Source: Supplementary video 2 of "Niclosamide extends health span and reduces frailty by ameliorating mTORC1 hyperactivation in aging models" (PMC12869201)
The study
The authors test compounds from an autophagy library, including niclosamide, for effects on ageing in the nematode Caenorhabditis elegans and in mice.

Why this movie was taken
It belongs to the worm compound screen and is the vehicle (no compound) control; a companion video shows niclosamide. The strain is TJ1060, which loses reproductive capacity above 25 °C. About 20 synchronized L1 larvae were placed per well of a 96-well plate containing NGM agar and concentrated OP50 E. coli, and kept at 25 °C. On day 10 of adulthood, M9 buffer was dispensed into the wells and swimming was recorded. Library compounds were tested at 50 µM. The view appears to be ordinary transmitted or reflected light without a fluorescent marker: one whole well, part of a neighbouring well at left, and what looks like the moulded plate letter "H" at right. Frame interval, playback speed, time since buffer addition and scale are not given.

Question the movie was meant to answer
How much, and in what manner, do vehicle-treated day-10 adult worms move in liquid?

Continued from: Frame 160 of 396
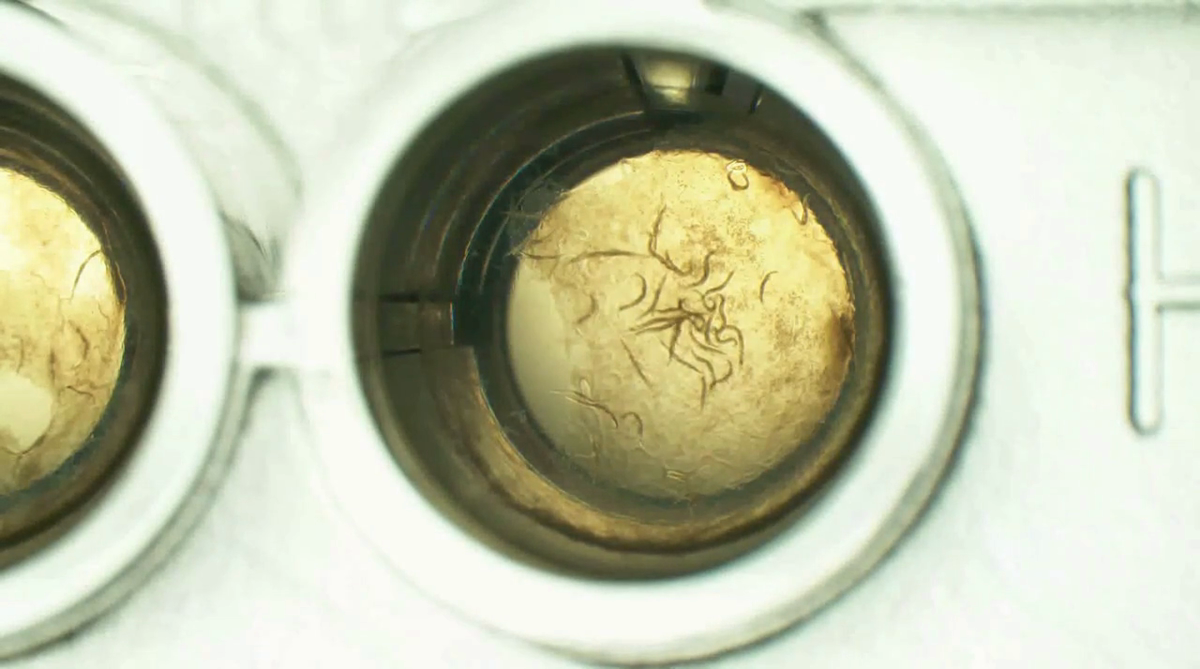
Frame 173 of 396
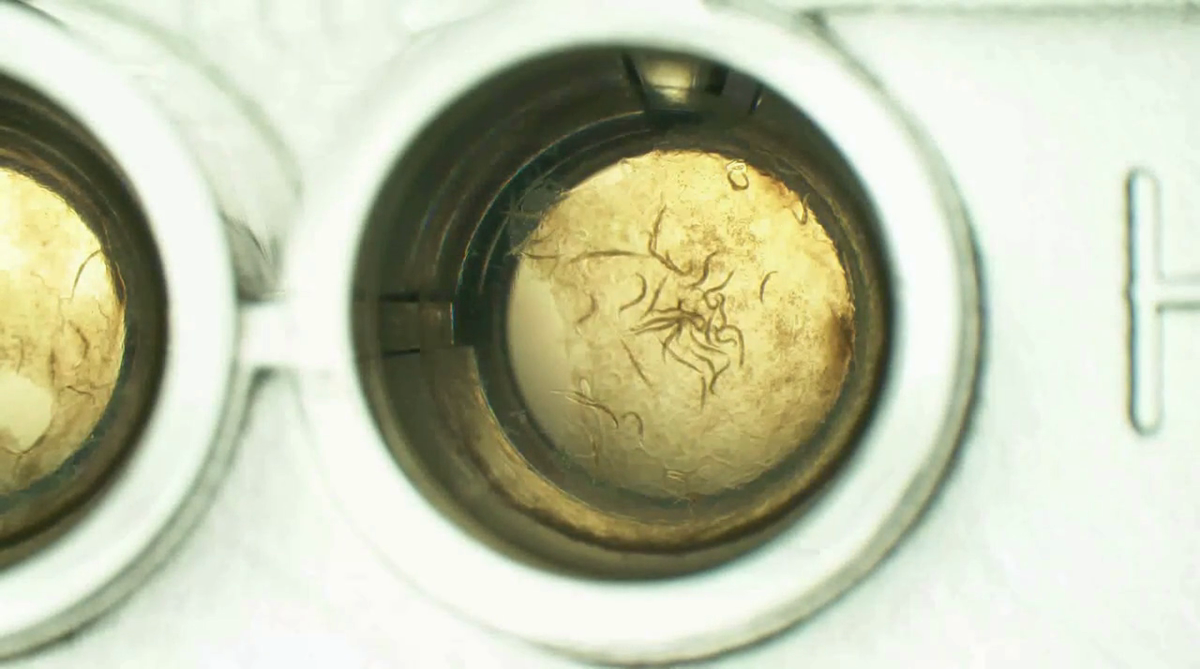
The coiled worm in the middle goes on opening: its hook widens until the tip lies across the top of its right-hand neighbour. The two bodies together outline a ring, but this is a crossing and not a renewed coil, so the worm is still in the same long release. Excitation of the shortened side has probably ended, leaving cuticle recoil and perhaps opposing muscle to spread the bend.

The lower-centre worm lets its bend run out at the far end and settles into a shallow S, its free end curving slightly to the other side. This fits relaxation of the shortened side while opposing muscle contracts weakly behind it. Its body now meets the end of the worm beside it. At the lower left of the tangle, the tapered end swings outward once more.

The outer worm of the parallel pair keeps turning its lower end away from the old arc, and the upper worm's free end extends further outward. The right-hand body largely holds its shape. The isolated straight worm and the small curved worm opposite show no clear response. Contraction is still being cycled within the tangle, but without useful propulsion.

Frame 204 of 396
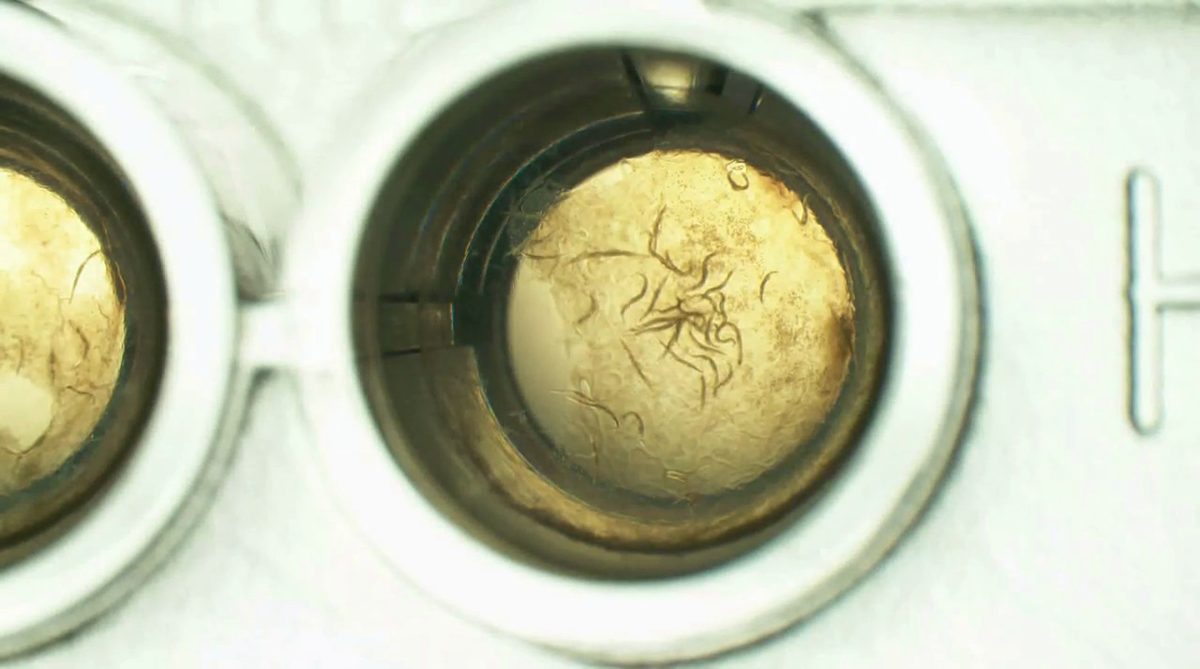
The coiled worm in the middle completes its release: its hook straightens and the freed end comes to lie down along its right-hand neighbour, with the rest of its slender body arching back toward the centre. One coil, a long hold and one gradual opening make a fixed contracture unlikely. The excitation that held one side short has probably ended, with cuticle recoil and perhaps opposing muscle extending the body, though overlap still hides where it begins.

The lower-centre worm does the opposite, bending its free end into a rounded hook and passing the bend on toward the far end by the close of the interval. The outer worm of the parallel pair turns its lower end into an S. Lying clear of the tangle, it is probably activating opposite muscle bands at different points, with a new bend following the old arc along the body.

The right-hand body rounds only slightly, and the upper worm keeps an S with its free end held outward. The isolated straight worm and small curved worm opposite show no clear response, and no worm swims away.

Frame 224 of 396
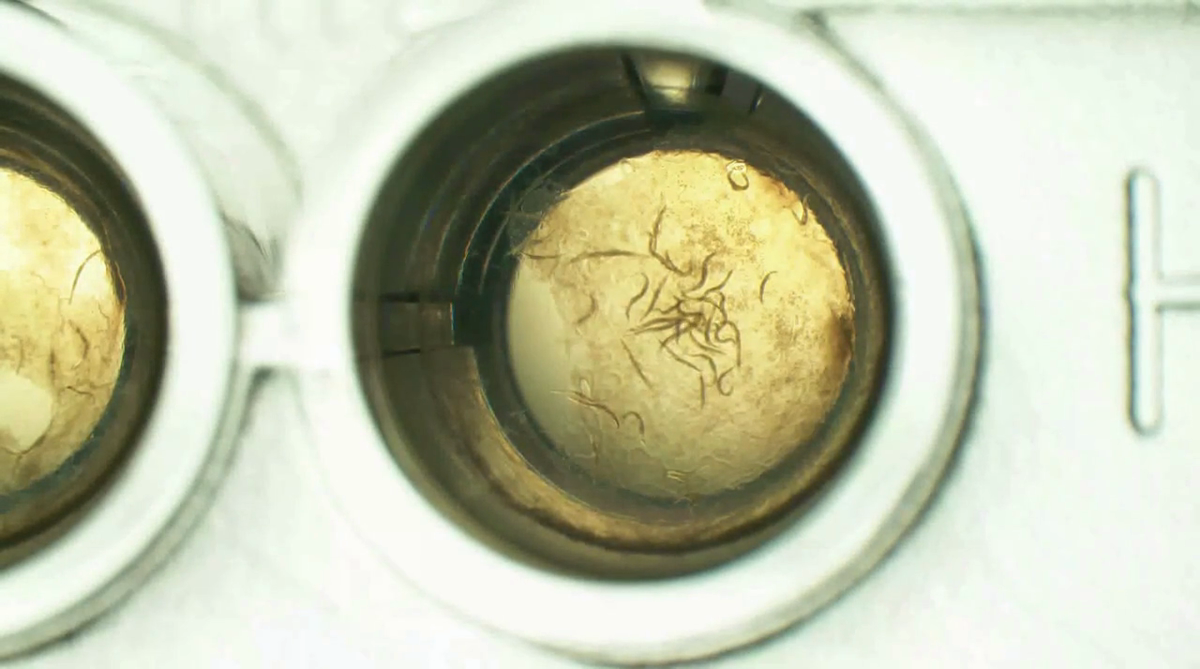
The motor circuits in the tangle keep cycling, and the lower-centre worm now reverses its bend. After running straight, its free end curls outward into a small, tight hook, mostly late in the interval. Shortening has shifted to the muscle bands that had been the outer side for several strokes, since simple cuticle recoil would straighten the body rather than curl it the other way. The hook is continuous with the lower-centre worm, while the neighbour ends in a faint, separate tip. Beside it, the tapered end at the lower left crosses the straight body at a new angle.

In the middle, the formerly coiled worm's arch flattens as its free end stretches further across its right-hand neighbour. The outer worm of the parallel pair deepens its S and swings its lower end back toward its partner. Clear of its neighbours, it shows a reversal of bend that must be its own, and one unfolding over far more frames than the lower-centre worm's strokes.

The right-hand body changes only slightly. The upper worm, isolated straight worm and small curved worm opposite hold still, and bending again yields almost no travel.

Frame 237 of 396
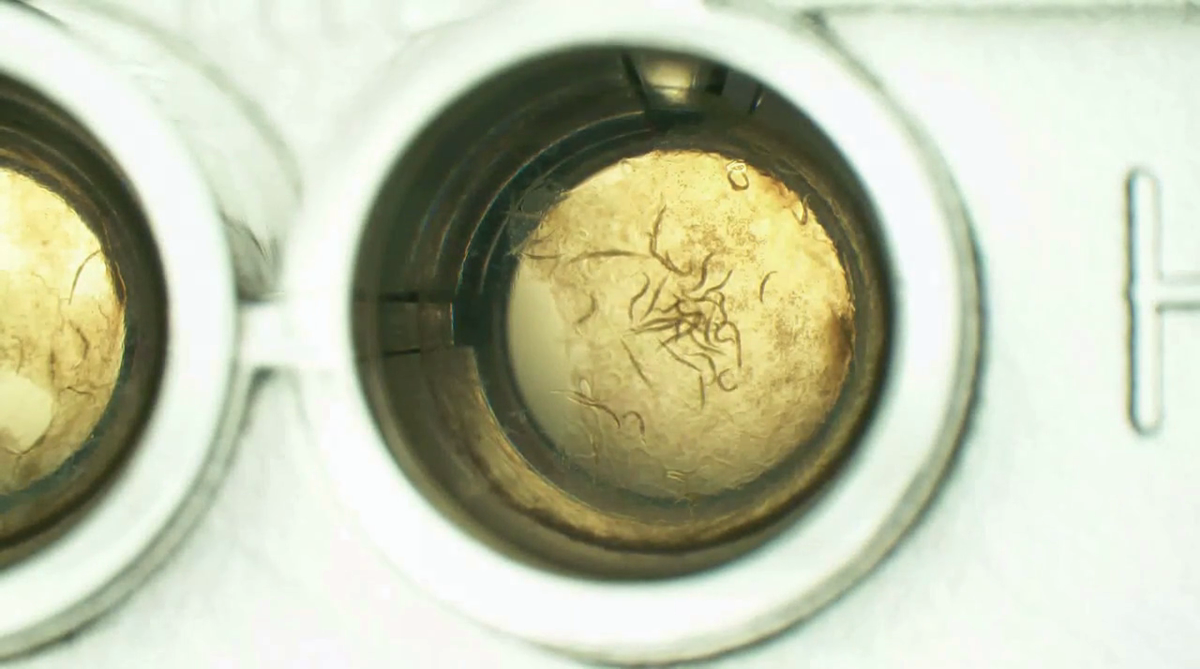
The lower-centre worm holds its reversed bend through most of the interval rather than springing straight, one of the few real pauses it makes. Its small, tight hook then becomes a rounder C, with the free end swung outward and the bend drawn closer to the tangle. Sustained shortening on the newly active side, followed by the bend moving on along the body, would explain this better than passive recoil.

The outer worm of the parallel pair brings its lower end further in toward its partner, sharpening the lower curve of its S. Lying clear of the tangle, it is probably bending itself and continuing its gradual stroke. In the middle, bodies near the coiled worm's former arch cross at new angles; one may be flexing, or a neighbour may be pushing it.

The right-hand body, upper worm, isolated straight worm and small curved worm opposite show no clear change. Motor output therefore remains intermittent, local and of little use for travel.

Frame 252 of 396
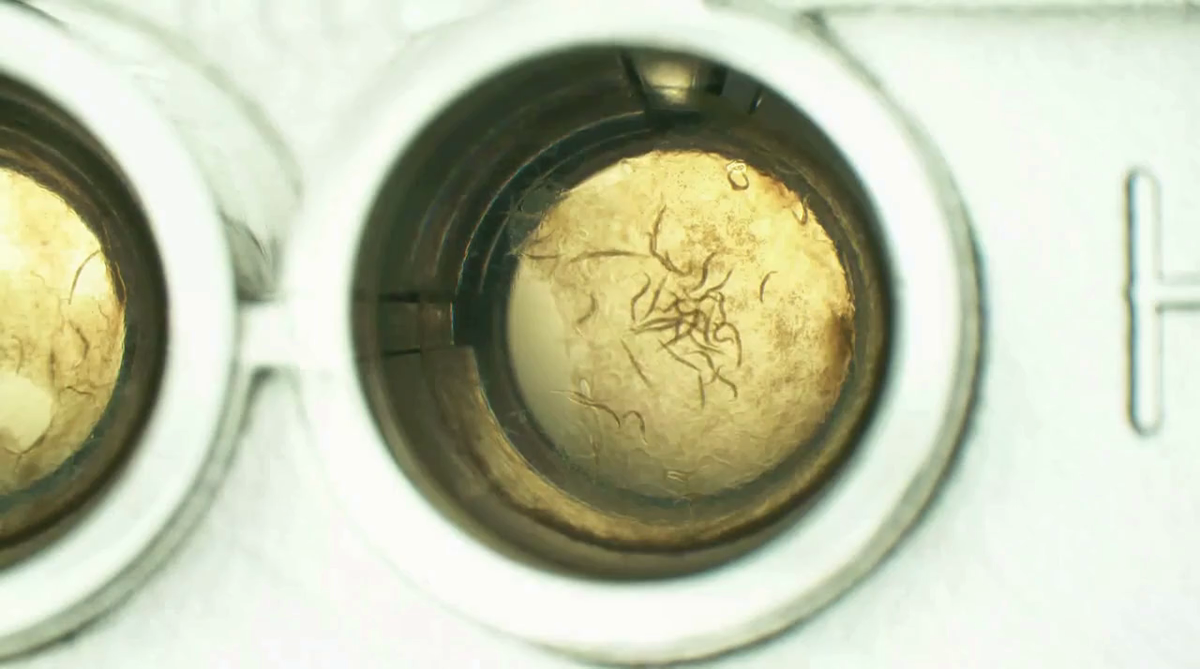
The lower-centre worm ends its reversed bend by passing it to the far end. The C opens steadily from the start of the interval, the free end swinging outward until the body is nearly straight by about two thirds of the way through. The free end then turns back toward the usual side, starting the next stroke at once. Muscle on the opposite side must be shortening again, since recoil alone would stop at straight. Holds of the sort just seen are therefore occasional in this worm, and most of its cycle is spent moving.

In the middle of the tangle, bodies draw into a tighter arch, while the slender worm that had coiled pulls its free end back from its right-hand neighbour. One or both may be contracting, though overlap could also mean a neighbour is pushing. The outer worm of the parallel pair becomes slightly more angular. The right-hand body, isolated straight worm and small curved worm opposite show no clear change, and no worm swims away.

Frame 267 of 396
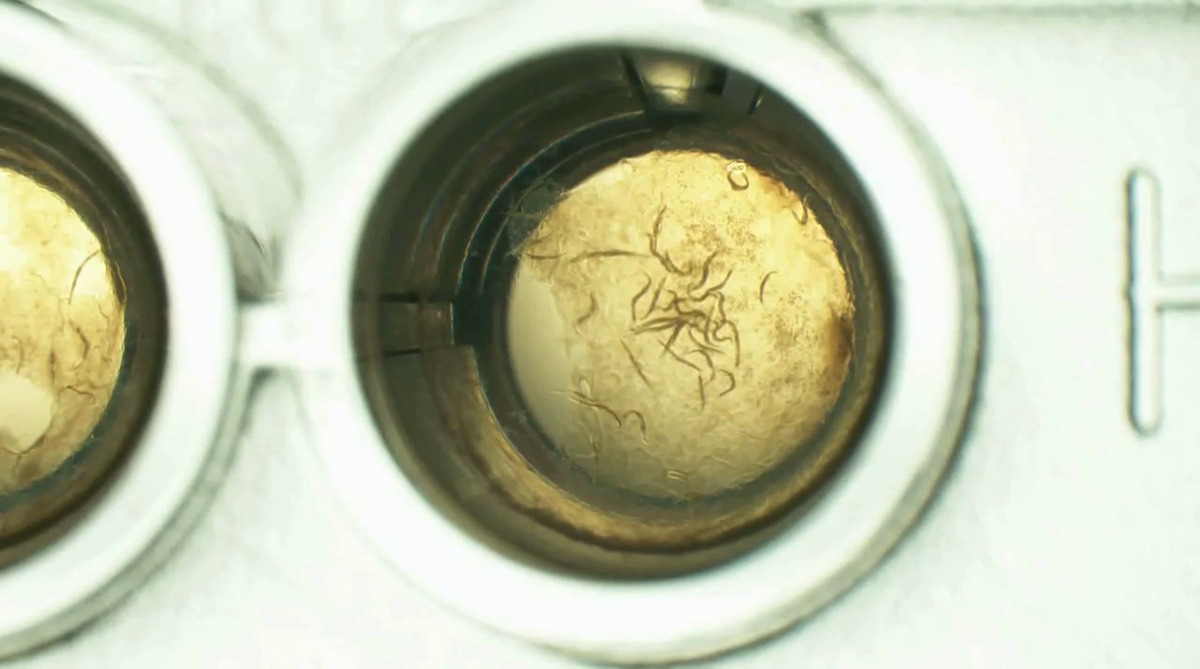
The lower-centre worm runs on into its next stroke, so its motor circuit still re-excites muscle after the reversed bend. The curve at its free end deepens to a hook by mid-interval and then moves toward the far end, giving a rounder C. Straightening could be elastic, but this renewed bend needs fresh shortening on its inner side, and its steady progress along the body again looks like a travelling wave. A small gap now separates the worm from its neighbours, which makes it more likely that separate worms have been meeting here, though part of one worm could be faint or out of focus.

In the middle of the tangle, the tight arch opens and its bodies draw together into a straighter bundle, probably as one worm relaxes, although neighbours may be moving it. The slender worm's free end hooks slightly near the top of its right-hand neighbour. The upper worm, parallel pair, isolated straight worm, small curved worm opposite and worm near the lower edge show no clear change, and no worm travels appreciably.

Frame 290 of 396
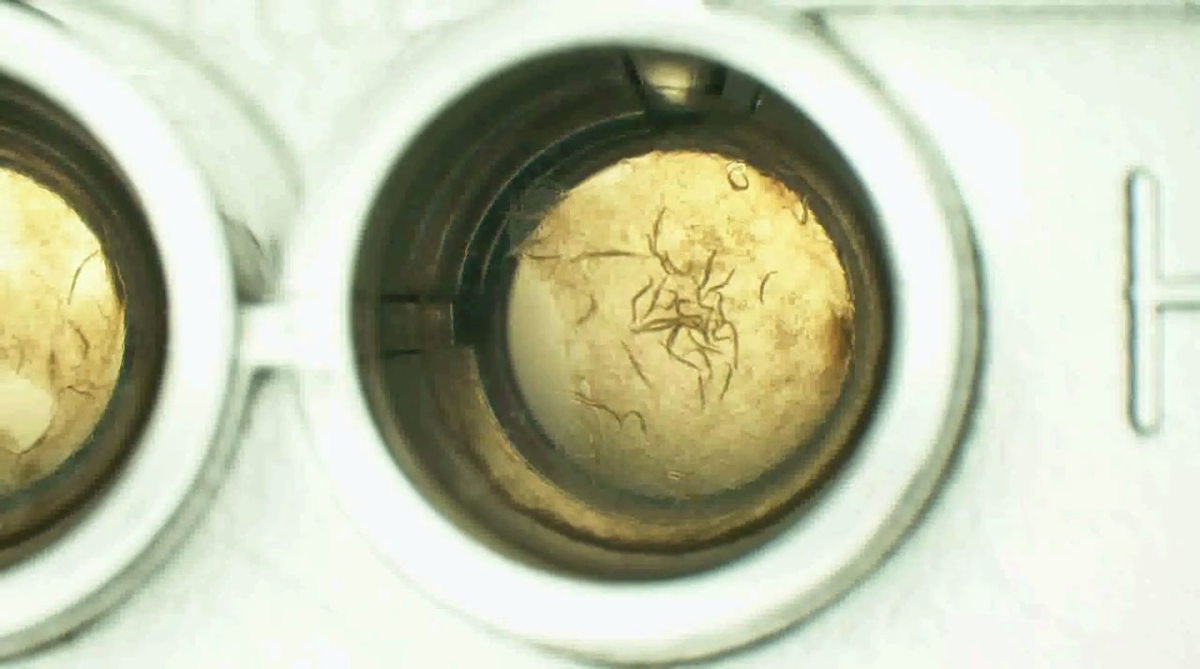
The lower-centre worm lets its bend run to the far end and straightens into a long, gently curved line, so its circuit has carried another bend along the body. Excitation of the shortened side has probably fallen, and cuticle recoil alone could account for this opening because the body ends nearly straight. The gap between it and the worm above remains, further supporting two animals here.

Other worms are in different phases. The upper worm straightens much of the S it had kept for many frames, so opposing contractions along its body have probably eased. The slender worm that had coiled drops its free end from the top of its right-hand neighbour toward the middle of the tangle. At the lower left, the tapered end swings until it meets the still, straight body, and the two together form an angular outline. Small loops beside the right-hand worm are too coarse here to interpret.

The parallel pair changes little, and the isolated straight worm and small curved worm opposite show no clear response. Bending is unsynchronized and still carries no worm away.

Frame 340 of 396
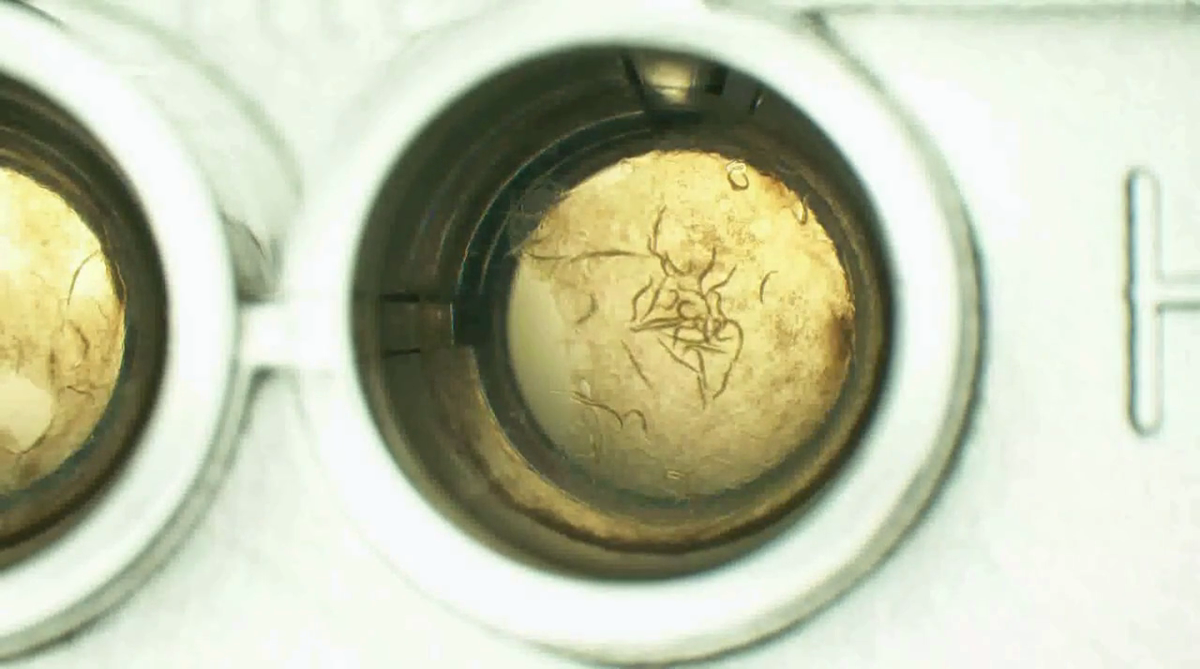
The lower-centre worm runs another full stroke, which shows that its motor circuit has not yet fatigued into silence. From its nearly straight line, its free end curls inward into a deep hook, the bend passes to the far end, and the body opens into a long, shallow arc. Renewed curling needs fresh muscle shortening, while cuticle recoil could do most of the opening. The gap to the body above has closed, so it no longer proves two animals; however, the joined line is much longer than the isolated straight worm, which still favours two worms meeting end to end.

The upper worm bends again into a deeper S after straightening, so its quiet spells were pauses. In the middle of the tangle, a thick body rounds into a fuller curl; the slender worm that coiled earlier lies above and to the right of it, so this is probably a different animal. At the lower left, the tapered end swings away and is drawn in under the tangle, leaving the straight body that it had touched. The isolated straight worm and small curved worm opposite still show no clear response. Repeated local strokes continue without carrying any worm out of the tangle.

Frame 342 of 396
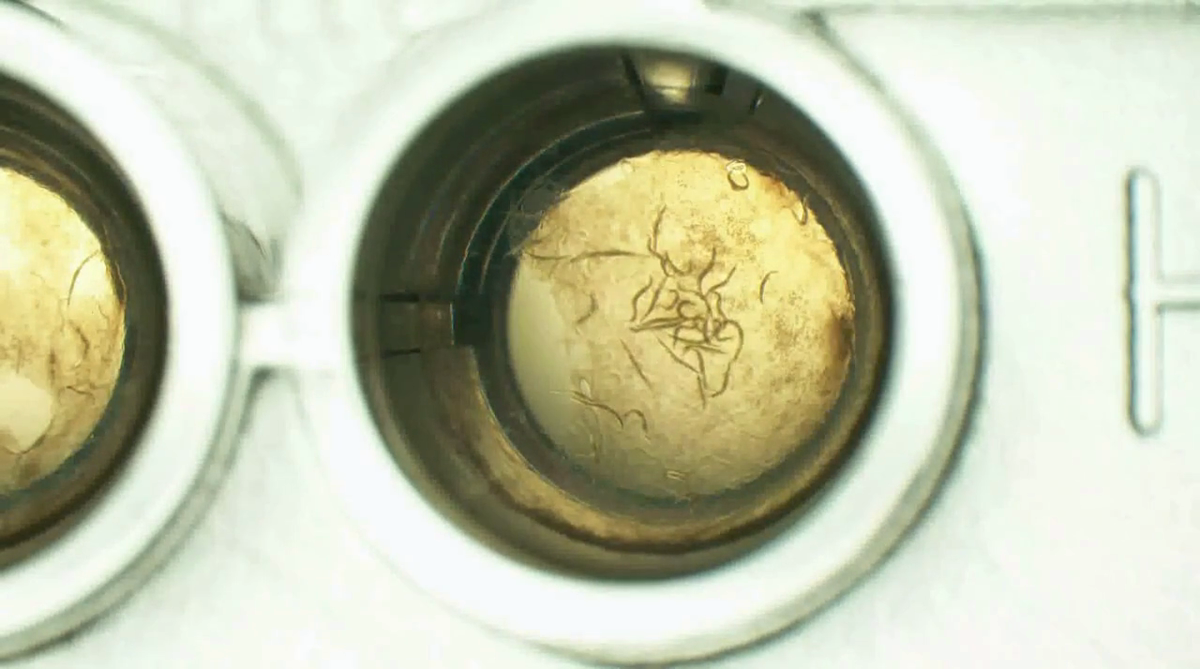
The lower-centre worm is starting its next stroke: the tip of its long, shallow arc turns inward, toward the straight body beside it, while the rest of the arc keeps its shape. The turn is small but progresses frame by frame, so it is probably real even though the current frame is sharper than the last. Muscle is probably shortening on the inner side near that end first, as in its earlier hooks.

The other worms do not visibly change. The curled body in the middle, the right-hand body, the upper worm and the parallel pair all hold their bends over this very short interval. That is too brief to distinguish a pause from a slow stroke, and it adds no evidence about whether the isolated straight worm and the small curved worm opposite are alive.

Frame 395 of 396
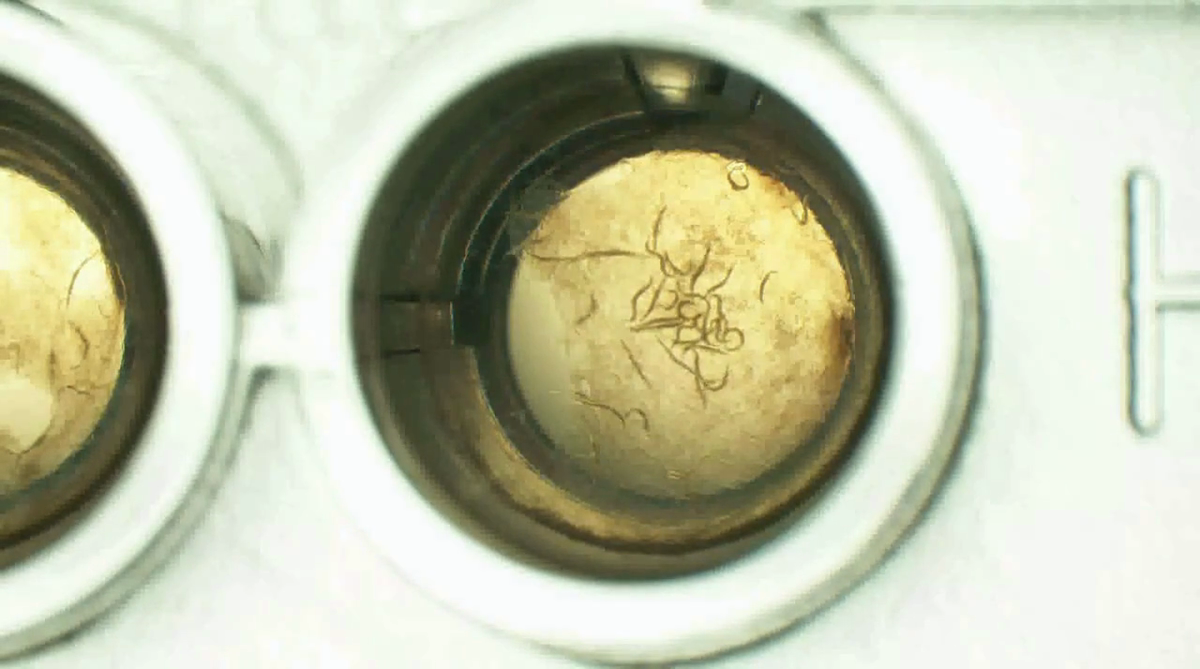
The two worms that met end to end now contract apart, which settles that they were separate animals with their own motor rhythms. The right-hand body winds into a nearly closed ring, tightening through much of the interval, and its inner end folds more deeply. The lower-centre worm goes through a complete stroke: its hook deepens and pulls away, the bend runs to the far end, the body lies nearly straight, and a new hook then forms on the same side. Its motor circuit keeps re-exciting the same muscle bands, and each bend travels from the free end, which may be the head.

In the middle, the curled body becomes squarer, and the slender worm beside it draws into a more angular arch, by its own contraction or by pushing. The upper worm straightens again. At the well's edge, a long worm slides inward along its own curved track until its tip reaches its neighbour, so a little travel is possible. The isolated straight worm and the small curved worm opposite have shown no clear response throughout, so paralysis or death is possible but unproven.

These vehicle-treated worms thus show uneven, lopsided bending with almost no travel. That fits aged motor output, though crowding may contribute.

